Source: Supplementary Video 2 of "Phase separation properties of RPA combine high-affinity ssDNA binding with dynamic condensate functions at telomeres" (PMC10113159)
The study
RPA is a complex of three subunits (RPA1, RPA2, RPA3) that binds and protects single-stranded DNA. The authors study how RPA molecules associate with one another, using purified protein in vitro and RPA in living human cells.

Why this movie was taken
It is part of the basic in vitro description of the purified complex, and corresponds to Figure 2b. There are no cells. Untagged, wild-type human RPA trimer, made in E. coli, is in buffer in a 384-well imaging plate at room temperature (by the methods, 12.5 µM RPA with 10% PEG-8000, a crowding agent; no DNA is mentioned for this experiment). It is a single greyscale view that appears to be transmitted light (brightfield), with no fluorescent marker, taken on a confocal microscope with a 63x oil objective. One frame every 5 s for about 20 min; the clock at top left is min:s (00:00 to 20:05). Scale bar 10 µm. The height of the focal plane is not stated.

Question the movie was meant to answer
What does the purified RPA complex look like in solution, and how, if at all, does its appearance change over 20 min?

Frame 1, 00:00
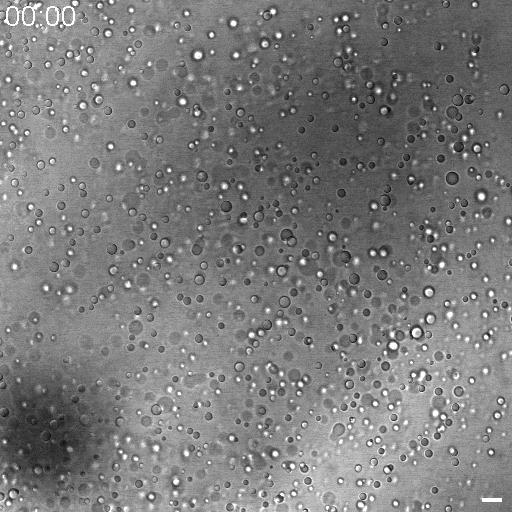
RPA is a stable trimer of RPA1, RPA2 and RPA3. In cells its OB-fold domains coat single-stranded DNA during replication and repair, and flexible linkers and a disordered RPA2 N-terminus let the complex rearrange and contact partners. Here it has been stripped of partners and apparently of DNA, so any assembly must come from RPA binding RPA, helped by PEG, which takes up volume and favours protein association. The movie tests whether such assemblies form and whether they behave as liquid or solid.

At the first time point RPA has already demixed into a protein-rich phase: hundreds of separate, smooth-edged bodies, mostly about 2–6 µm across, stand out from the buffer by refractive index alone. Nearly all are round, as expected if surface tension shapes a fluid, whereas amorphous aggregates would usually be ragged. Bright spots and dark-rimmed discs are probably droplets at different heights, so brightness does not report protein content. The larger, faint discs may be droplets spreading on the well bottom, or simply out of focus. One pear-shaped body in the lower part of the field could be a pair caught merging, but a single frame cannot separate fusion from overlap. Roundness suggests liquid; coalescence followed by relaxation to a sphere would be stronger evidence.

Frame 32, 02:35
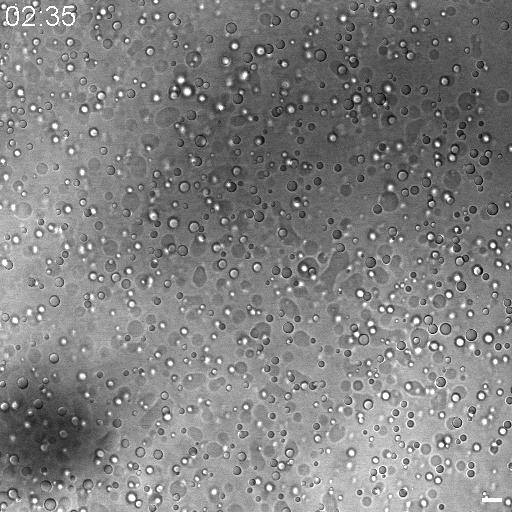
RPA's dense phase is behaving as a liquid both in suspension and on a surface, probably the well bottom. Toward the lower left, two bright droplets touch by about 00:20, form one oblong body at 00:35 and are round by about 00:45; the product then sharpens into a thin-rimmed disc, as if sinking into focus. Another pair, touching at 01:05, is a single round droplet by 01:10. So free droplets fuse and round up within about 5–10 s.

The faint, flat bodies have become broader, and many are now oval or lobed. They hold their positions while the free droplets drift past together at roughly 0.04 µm/s, so most are probably adherent pools rather than out-of-focus droplets. Droplets denser than buffer would sink, touch the surface and spread as RPA–surface contacts compete with RPA–RPA cohesion.

The pear-shaped body stayed in place, lost its neck within about 25 s and slowly became a rounder, fainter pool, favouring fusion over chance overlap. Near mid-field, an elongated, waisted pool appeared by about 01:45 and is still not round at 02:35. Pools thus relax far more slowly than free droplets, as expected if surface drag or pinned edges hold them back.

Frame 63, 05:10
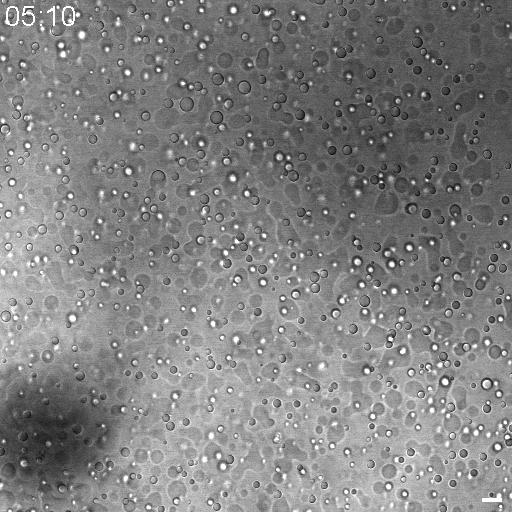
RPA's adherent dense phase is turning from separate pools into a partly joined, puddled layer, its share of the surface growing from roughly a fifth at 02:35 to about a third by 05:10. Many pools have broad, lobed outlines. The waisted pool near mid-field did not round up; by about 03:25 it had joined the pool beside it, and a larger region with a long curved edge now occupies that area.

A nearby pool that was round at 02:35 had a small droplet resting against it until 03:05. By 03:30 the droplet is gone and the pool is larger, with a corner where the droplet sat, so it was probably absorbed. The pool is still flat-sided at 05:10. This fits a film whose edges move slowly over the surface, although stiffening of the dense phase is not excluded.

Free droplets relax much faster. In mid-field, two round droplets touch at 03:20, form a waisted capsule at 03:25 and are one larger round droplet at 03:30. That is direct coalescence with rounding in about 5 s. Round droplets are only slightly sparser, so settling has barely drained the supply.

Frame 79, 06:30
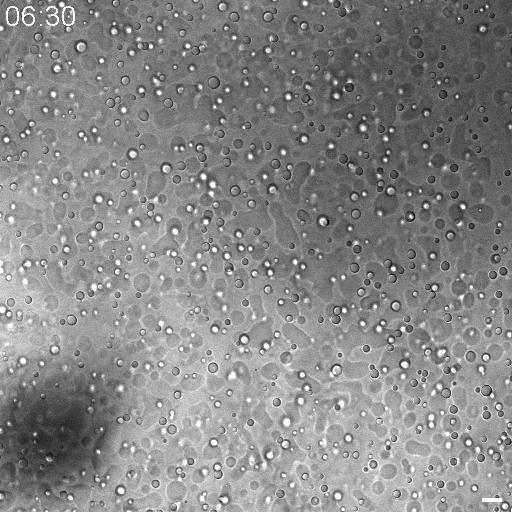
RPA droplets that have settled are now spreading one by one into the adherent layer. Left of mid-field, a dark-rimmed round droplet at 05:10 lies over a faint small pool; within about 20 s it loses its rim and becomes a broader, fainter pool, an oval by 06:30. In mid-field, two droplets of about 5 µm sit in contact from at least 05:05 to 05:50. They do not fuse. The upper one fades into the film by 06:00 while the lower keeps its size, and by 06:15 that one is flattening too. Droplets can thus rest against each other and against the film for most of a minute and then spread within seconds, probably once the buffer trapped under them drains.

Once spread, the pools relax slowly. Near mid-field, a long bottle-shaped pool was clearly outlined by 05:50 and has barely rounded 40 s later. The flat-sided pool, however, has rounded noticeably between 05:10 and 06:30, so its edge moves and is not permanently pinned; surface drag or viscosity would explain the slowness. Round droplets remain plentiful.

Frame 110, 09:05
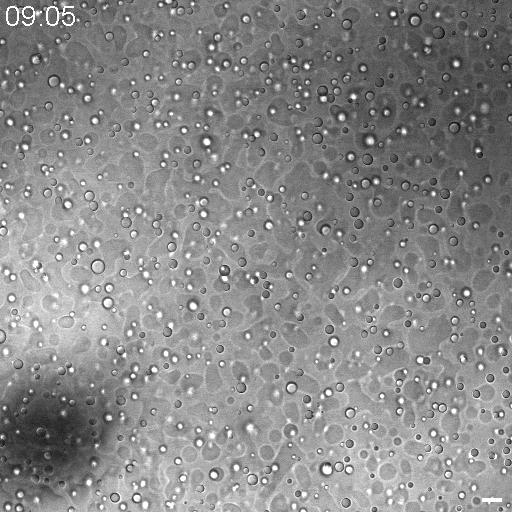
RPA droplets are fusing, sinking and spreading together at nine minutes. Left of mid-field, a large bright droplet sharpens into a rimmed disc as it comes into focus, and it also takes in a neighbour. Two small droplets beside it merge at 08:25, the product touches the large droplet until 08:40, the pair is pear-shaped at 08:45, and one round droplet almost 8 µm across is left by 08:55. Rounding in about 10 s shows the dense phase is still liquid.

Just below, a crisp droplet keeps its place and focus from before 06:30 until about 08:45, then spreads into a wide, faint oval by 09:05, taking in a smaller neighbour that had flattened first. A wait of more than two minutes before such quick spreading suggests that the barrier is at first contact with the surface, probably draining of trapped buffer, rather than stiffness inside the droplet.

The adherent layer has grown to roughly 40% of the surface, and regions with winding edges are spreading. The bottle-shaped pool is still a closed, elongated body at 09:05. Its neck had shortened by about 08:20, then its narrow end lengthened again, probably by joining a small pool there. Plenty of droplets remain.

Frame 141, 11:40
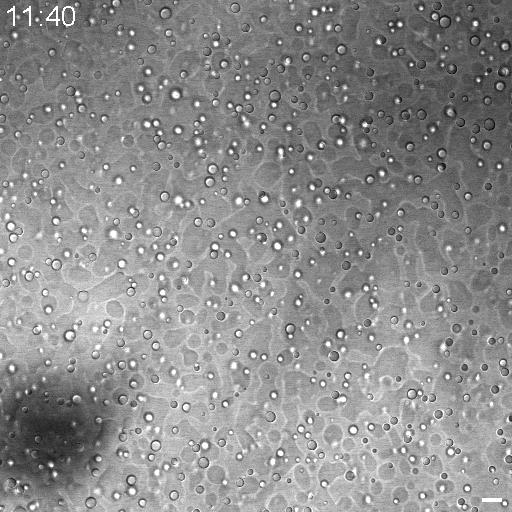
RPA's adherent layer is growing by droplets that settle, spread and join the pools they touch, and one site toward the bottom of the field shows the whole sequence. A large droplet is sharp-edged by about 09:50, with a smaller round droplet beside it that flattens into a pool by about 10:35. The large one turns dark, loses its rim at 11:05–11:15 and spreads into a pear-shaped pool. At 11:20–11:25 this opens into the neighbouring round pool, and by 11:40 the two form a single lobed pool. The droplet therefore did not drift away; it became part of the layer. Joining within about 10 s means the spread dense phase still flows, while the lobed outline that remains shows that it rounds slowly once attached.

The bottle-shaped pool near mid-field keeps its closed, elongated outline until about 10:50, and by 11:20 one side has opened into the surrounding film. Stillness followed by rapid change suggests that pools wait until contact or an arriving droplet bridges the buffer gap between them. The dense phase now covers nearly half of the surface, several isolated round pools persist, and free droplets remain plentiful.

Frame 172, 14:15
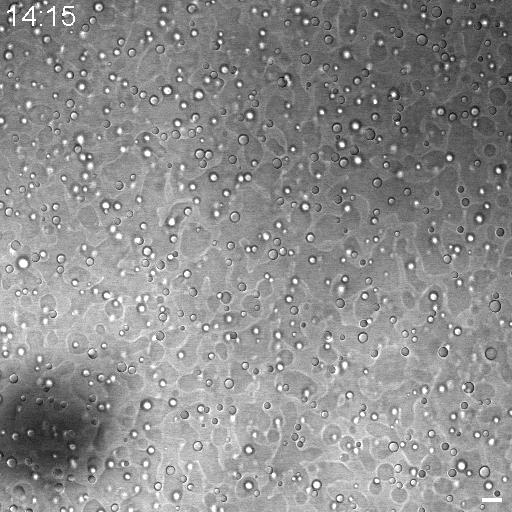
RPA's adherent layer keeps coarsening as small pools join larger ones, with little change in the area covered, still a little under half. Right of and below mid-field, a small ring at 11:40 is a pool, or a droplet resting there, enclosed by a lighter tongue of buffer gap. By 12:30 the ring has broken on the side facing the film and its centre has become continuous with it. Losing the ring removes boundary and so lowers interfacial energy, as expected of a fluid. The outer edge of the surrounding lobe persists and can still be traced at 14:15, so large boundaries outlast small ones.

Contact still seems to control merging: isolated pools below mid-field keep their place throughout, with buffer all round them.

Above a pool to the right, two droplets lie side by side from about 12:40 to 13:45. They are one oblong body at 13:50 and a single larger round droplet by 13:55. This is fusion with rounding in about 5 s, so free droplets are still liquid this late. The long wait beforehand may be drainage of buffer between them, or a difference in height closing. Droplets are still plentiful.

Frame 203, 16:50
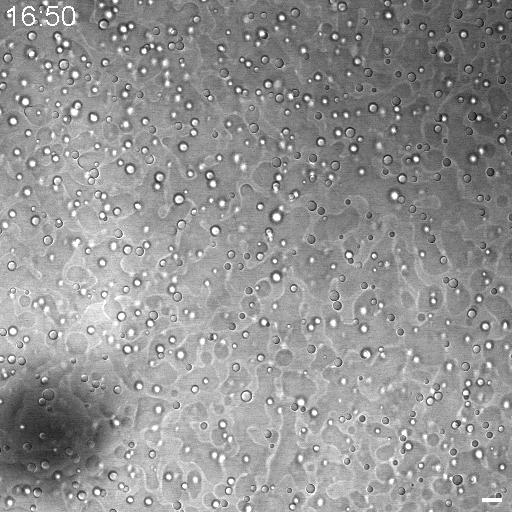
RPA's free droplets still coalesce as liquids after 14 minutes. Above and left of mid-field, two droplets of about 5.6 and 5.1 µm touch at 14:20, form a waisted body at 14:25 and are one round droplet of about 6.4 µm at 14:30, close to the size expected if their volumes add. The product fades at 14:45 and is gone at 14:50, while the third droplet below stays. Free droplets drift far too slowly to leave in 5 s, so it probably spread into the film beneath.

The adherent layer relaxes over minutes. Left of mid-field, a pointed wedge narrows over about two minutes into a small rounded knob. Its inside matches the lighter buffer gaps rather than the darker pools, so this is probably a gap in the film, retracting under surface tension against surface drag.

Beside it, a broad pool keeps a closed outline until about 16:30. A settled droplet sits at its upper edge, and when that droplet vanishes by 16:40 the outline is open there, so the droplet probably bridged pool and film. Dense phase now covers about half of the surface. A round pool just below mid-field persists, and droplets remain plentiful.

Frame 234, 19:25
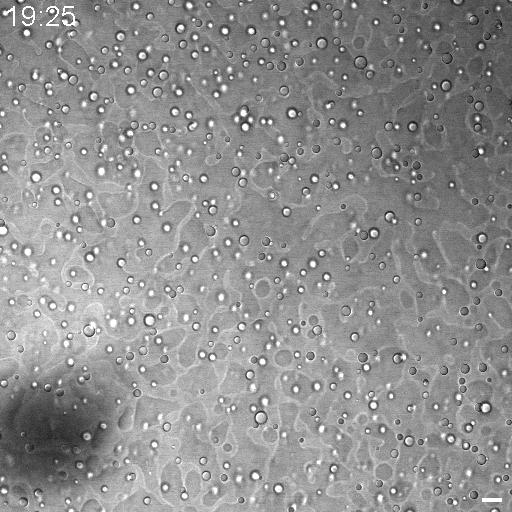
RPA droplets are still wetting the surface at 17–18 minutes, and one site shows them choosing the film over each other. Right of and below mid-field, two droplets of about 5.2 and 4.3 µm sit in contact from 16:50 to 17:30. At 17:35 the lower one is gone, a darker patch of film lies where it was, and the upper one has exactly its former size; had they fused, it would have grown to about 6 µm. The upper droplet then flattens at 18:05–18:10 into an oval pool, and by about 18:40 its outline has merged into the film. Contact lasting 40 s or more without fusion, followed by spreading within about 5 s, points to slow drainage at the interfaces, or another contact barrier, rather than stiff interiors.

The adherent layer, now a little over half of the surface, is still coarsening. Below and left of mid-field, the smaller of two neighbouring round pools has joined the film by about 17:35, while the larger persists, as does the round pool just below mid-field. Narrow gaps beside other pools stay open for minutes, so nearness alone does not cause merging. Free droplets remain plentiful, so demixed RPA has not fully settled by 19:25.

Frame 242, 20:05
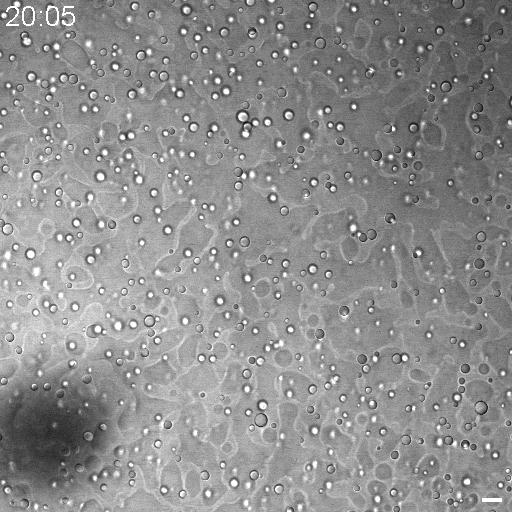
RPA's dense phase ends the recording still fluid, with both fusion and wetting visible in the last 40 s. Above mid-field, four bright droplets form a tight cluster at 19:25. Two of them touch and join at 19:30, and one larger round droplet is there by 19:35, with smaller ones still beside it at 20:05. To the lower right, a dark droplet rests beside a faint pool until 19:55; at 20:00 a single broad oval pool covers the place of both. The droplet therefore spread and joined its neighbour within about 5 s, after sitting there for more than half a minute.

The adherent layer changes little otherwise, and the round pool just below mid-field is still separate. Overall, RPA without added DNA makes droplets that behave like a liquid under crowding and wet a surface. Some slow stiffening remains possible, because the film's slow relaxation cannot separate viscosity from surface drag or pinning. Internal-mobility measurements such as FRAP would test it.

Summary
RPA is a trimer that normally coats single-stranded DNA. Here, with PEG crowding and apparently no DNA, it separates into a protein-rich phase, presumably through weak RPA–RPA contacts. Demixing had already happened at 00:00, when hundreds of smooth, round droplets, mostly about 2–6 µm across, filled the field, so nucleation was not seen.

Droplets then sank, very probably onto the well bottom, and spread into fixed, flat pools past which the free droplets drifted. The adherent dense phase grew from roughly a fifth of the surface at 02:35 to a third at 05:10, nearly half at 11:40 and a little over half by 19:05, while the number of separate pools fell by about half or more from its peak. Isolated pools turned into a connected film crossed by narrowing buffer gaps. Settled droplets fed and bridged the pools, as at 11:05–11:25.

Free droplets fused and rounded within about 5–10 s throughout (00:35, 03:25, 08:45, 13:50, 14:25, 19:30). The film relaxed over minutes, probably because of surface drag or pinned edges. Droplets were still plentiful at 20:05.

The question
Purified RPA forms round, micrometre-sized droplets that behave like a liquid. Over 20 min they fuse, settle and spread, while separate pools give way to a coarse, connected surface layer. The movie answers the question of appearance and change clearly: compare 00:00, 05:10, 11:40 and 20:05.

It answers the question of material state largely but not fully. The best evidence is fusion caught in the act: contact at 03:20, a waisted capsule at 03:25 and a round droplet at 03:30, and the same at 14:20–14:30, where the product is close to the summed volume. Quick rounding at 19:35 shows no wholesale hardening, but mild stiffening is not excluded and height is not measured. The movie cannot show whether PEG is required or whether RPA does this in cells. In other work, RPA foci in drug-treated cells were mobile, fused, and recovered within 60 s after bleaching (PMC13255724).

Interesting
First, RPA's dense phase wets the surface. This is not peculiar to RPA: low-surface-tension condensates commonly spread on glass (PMC10586374), so part of the 20-min change may be a property of the well. The darker side of the late outlines is probably protein, because settled droplets spread into patches of that tone and the lighter areas are continuous with the early buffer. Fluorescent RPA imaged in z-stacks on passivated and untreated glass would test both.

Second, droplets wait before they spread. One rested for more than two minutes before spreading within about 20 s (08:45–09:05). Two touching pairs (05:05–05:50 and 16:50–17:30) never fused; each droplet went into the film instead. Slow drainage of trapped buffer, or charge on the interfaces, could set the wait. Confidence is moderate, because depth overlap can mimic contact between droplets. Faster imaging, optical-tweezer fusion and varied salt or PEG would test it.

Third, bright droplets number about 400–440 per frame from start to end, with no overall growth in size, despite fusion and settling. Larger droplets may sink out while the viscous PEG solution slowly supplies others from above; continued nucleation is an alternative. Confidence is low, because only droplets near focus are counted. Time-lapse z-stacks with droplet tracking would separate them.

